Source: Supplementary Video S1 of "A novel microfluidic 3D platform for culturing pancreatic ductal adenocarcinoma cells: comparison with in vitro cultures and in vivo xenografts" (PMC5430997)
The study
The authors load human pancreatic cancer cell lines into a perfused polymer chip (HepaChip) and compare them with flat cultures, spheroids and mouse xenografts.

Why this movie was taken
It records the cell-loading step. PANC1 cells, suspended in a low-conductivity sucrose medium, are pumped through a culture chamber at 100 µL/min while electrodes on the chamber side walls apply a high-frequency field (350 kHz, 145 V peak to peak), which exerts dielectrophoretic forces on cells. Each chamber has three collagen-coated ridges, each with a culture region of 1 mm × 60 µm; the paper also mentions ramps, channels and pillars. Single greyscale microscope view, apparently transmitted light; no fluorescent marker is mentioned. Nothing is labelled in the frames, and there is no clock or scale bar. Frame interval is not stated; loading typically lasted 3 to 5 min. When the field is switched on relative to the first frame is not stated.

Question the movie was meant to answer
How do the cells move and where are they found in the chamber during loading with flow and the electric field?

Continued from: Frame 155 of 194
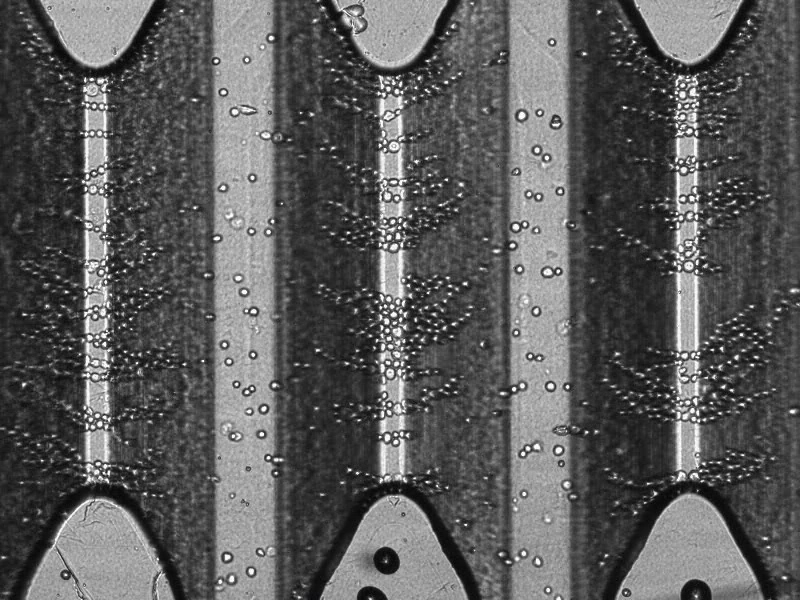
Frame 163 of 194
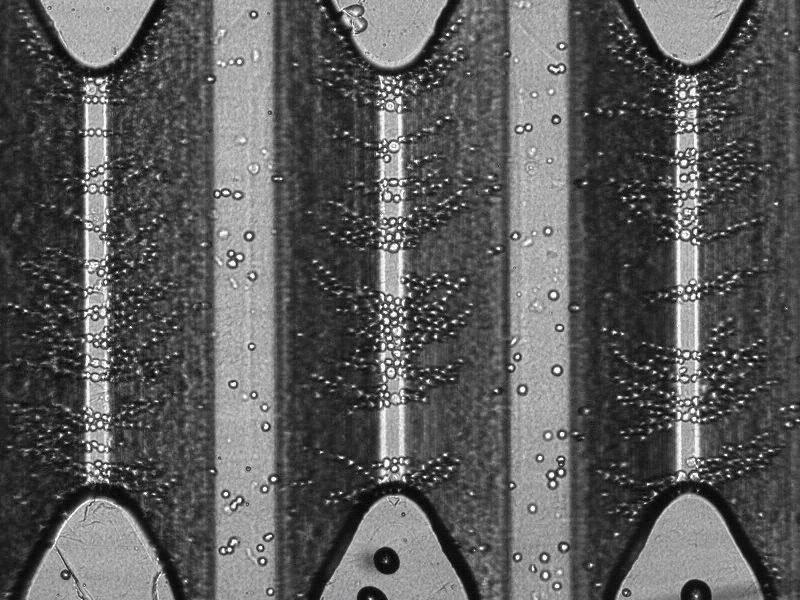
The PANC1 cells are passing chains downstream again, and a newly captured row shows how arm load can start a slide. On the right ridge, a short file reached the bare gap by frame 158 and spanned the ridge by 159. It then linked with the outer arm of the upstream group, and by 162 had taken that arm and begun sliding downstream. The cluster ahead kept sliding, about three cell diameters, and also gained a long arm, probably from the same bundle. The packed upstream core stayed put. Drag therefore matters for a row only a few cells wide, qualifying my emphasis on local grip over arm load.

On the middle ridge, a short row crept against the flow to the upstream pillar, while the row ahead moved downstream to join the large cluster. As with the earlier left-ridge row, a stronger field near the pillar, or attraction to its chains, could overcome drag. The left ridge gained a row but otherwise held; captured cells remain round.

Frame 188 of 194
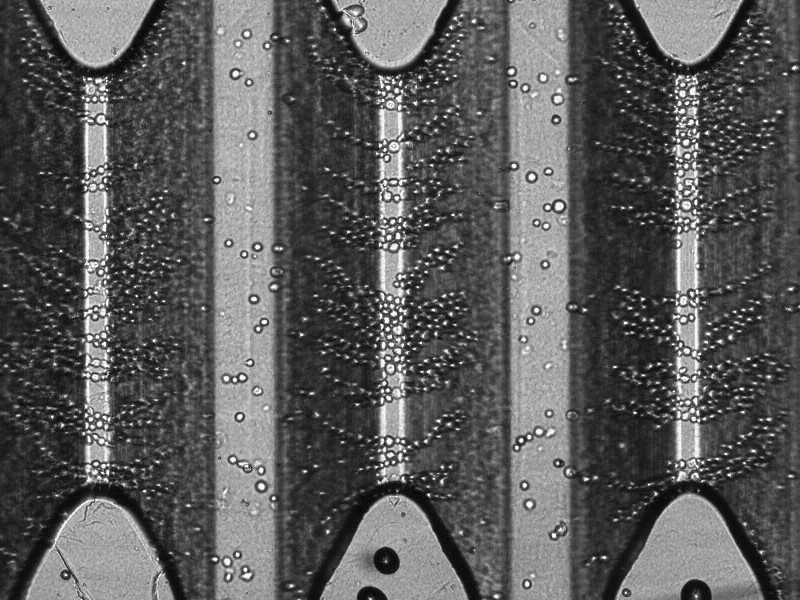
The PANC1 cells are now jamming toward the right ridge's downstream pillar, while the bare stretches left behind are reseeded. There, the newly loaded row slid about six cell diameters, then slowed to a near stop by frame 184 behind rows that had also stalled. Contact and load-sharing with packed neighbours probably brake it; a stronger field near the pillar may help.

Upstream, a short file approached over the ramp at frame 171 and formed a small row on the ridge by 172–173. While lightly loaded, that row drifted more than one cell diameter against the flow by 184, toward the upstream group and far from the pillar. Attraction to neighbouring chains, not only a stronger field at a pillar, may therefore overcome drag. By 188 it carried long arms, probably handed over from the upstream group, whose leading row had begun to tilt while its core stayed put. On the middle ridge, an arm just ahead of the large cluster was rooted at one edge of the ridge rather than in a full row, while another row crept away from the upstream pillar.

Chains have thickened beside all three downstream pillars, so some shed cells are retained there. Left-ridge rows mostly held. Captured cells remain round, with no sign of spreading.

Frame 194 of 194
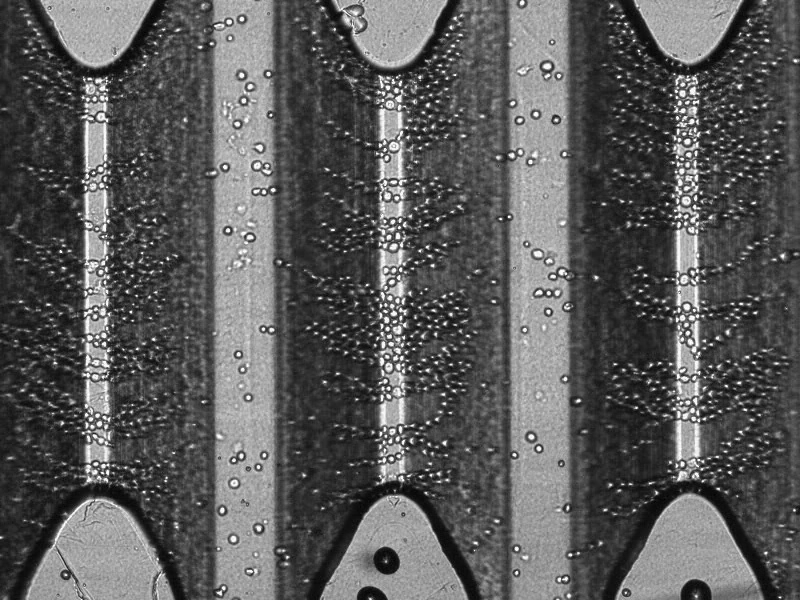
The PANC1 cells end the movie still in dynamic, field-driven capture rather than settled attachment. On the right ridge, the row that had just gained heavy arms began to slide, moving about two cell diameters downstream. A cluster formed just behind it and shared its arms, partly at the expense of the upstream group: that group's leading row, in place since about frame 119, peeled from one end and was drawn out into an oblique string joining the cluster, while the rows behind it held. Slip therefore reaches even a long-held row once linked cells pull on it, which again supports drag as the trigger and argues against firm adhesion there.

On the middle ridge, the long arm ahead of the large cluster was largely shed, and the next rows downstream lengthened. An arm near the upstream pillar swung steeply toward the cluster. Left-ridge rows held, though one gained longer arms.

Channel cells and grainy clumps still pass uncaptured. Loading therefore concentrates cells on ridges and in ramp chains, but unevenly, leaving bare stretches. Captured cells remain round and the field is never clearly shown off for long, so whether collagen would hold them, or they are viable, remains untested here.

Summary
Suspended PANC1 cells behave as polarisable bodies: the field probably drives charge in each intact cell's salty cytoplasm more strongly than in sucrose, pulling cells toward high field and end to end. At frame 1 they are scattered and the ridges nearly empty. Capture begins between frames 18 and 19, probably at field onset, when cells creeping along the middle ridge's edges jump inward; by 26 crosswise rows stand on all three ridges. From 48 to 131 the rows grow arms over the ramps, capture passing cells, slide mostly downstream, merge into packed clusters and pass shed chains onward. At 133–134 many arms loosen together without any surge in channel flow, probably because the field briefly failed or weakened; files re-form by 136 and are largely rebuilt by 139. Loading then continues to 194, with rows jamming toward the right ridge's downstream pillar and bare stretches being reseeded. The captured cells stay round, so the movie shows reversible holding under drag, without visible spreading on collagen.

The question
The movie answers this partly. Cells travel along the channels with the flow; some leave to form chains over the ramps and rows across the ridges, while many pass uncaptured (frames 26, 85, 194). Rows can stay, slide downstream, merge, lose arms or creep upstream, which happened on all three ridges (26–66, 163, 172–184). By frame 194 cells occupy all three ridges unevenly, but many sit in ramp arms and beside pillars, outside the intended culture strips. Crosswise alignment, the abrupt onset and the loosening and recovery at 133–139 support dielectrophoretic capture. Without a recorded field state, time scale or field-off control, the movie cannot prove that cause or give absolute speeds or capture efficiency; its frames are also unevenly spaced in time. The movie's legend says the cells adhere to the collagen, but nothing here tests that.

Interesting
1. Rows with few cells on the ridge often slide after gaining arms, while packed cores usually stay as their arms tear away (120, 155–163). Cells in a core may share drag. Moderately sure, since some long-armed rows also stayed, and at the end the leading row of a long-held group peeled away (188–194). Test by tracking slip against cell number and arm length at several flow rates.

2. During the loosening, ridge cores kept their places (133–136), although lone cells before capture would have crept about a cell diameter in that time. Slow flow alone is thus a weak explanation; packing, early collagen binding or residual field remain. The retention is clear; its cause is not. Test with logged field-off pulses on collagen-coated and uncoated ridges, with integrin-blocking antibodies.

3. Channel cells speed up by nearly a fifth over the movie, allowing for the uneven frame spacing, with a dip of about 5% when the chains loosen (134–137). Chains over the ramps probably obstruct flow there and divert it into the channels, which would raise the speed at which later cells pass. Moderately sure, because the dip coincides with loosening, but pump drift could cause the slow rise. Test by tracking tracer beads with pump pressure logged.

4. Grainy clumps pass mostly uncaptured (126, 146, 194), though one travelled attached to a file of cells (about 155). They could be dying cells with leaky membranes, or debris; low confidence. In yeast, dielectrophoresis trapped live cells and left dead ones (PMC7281093). Test with live/dead dyes during loading, comparing viability of captured and outflowing cells.

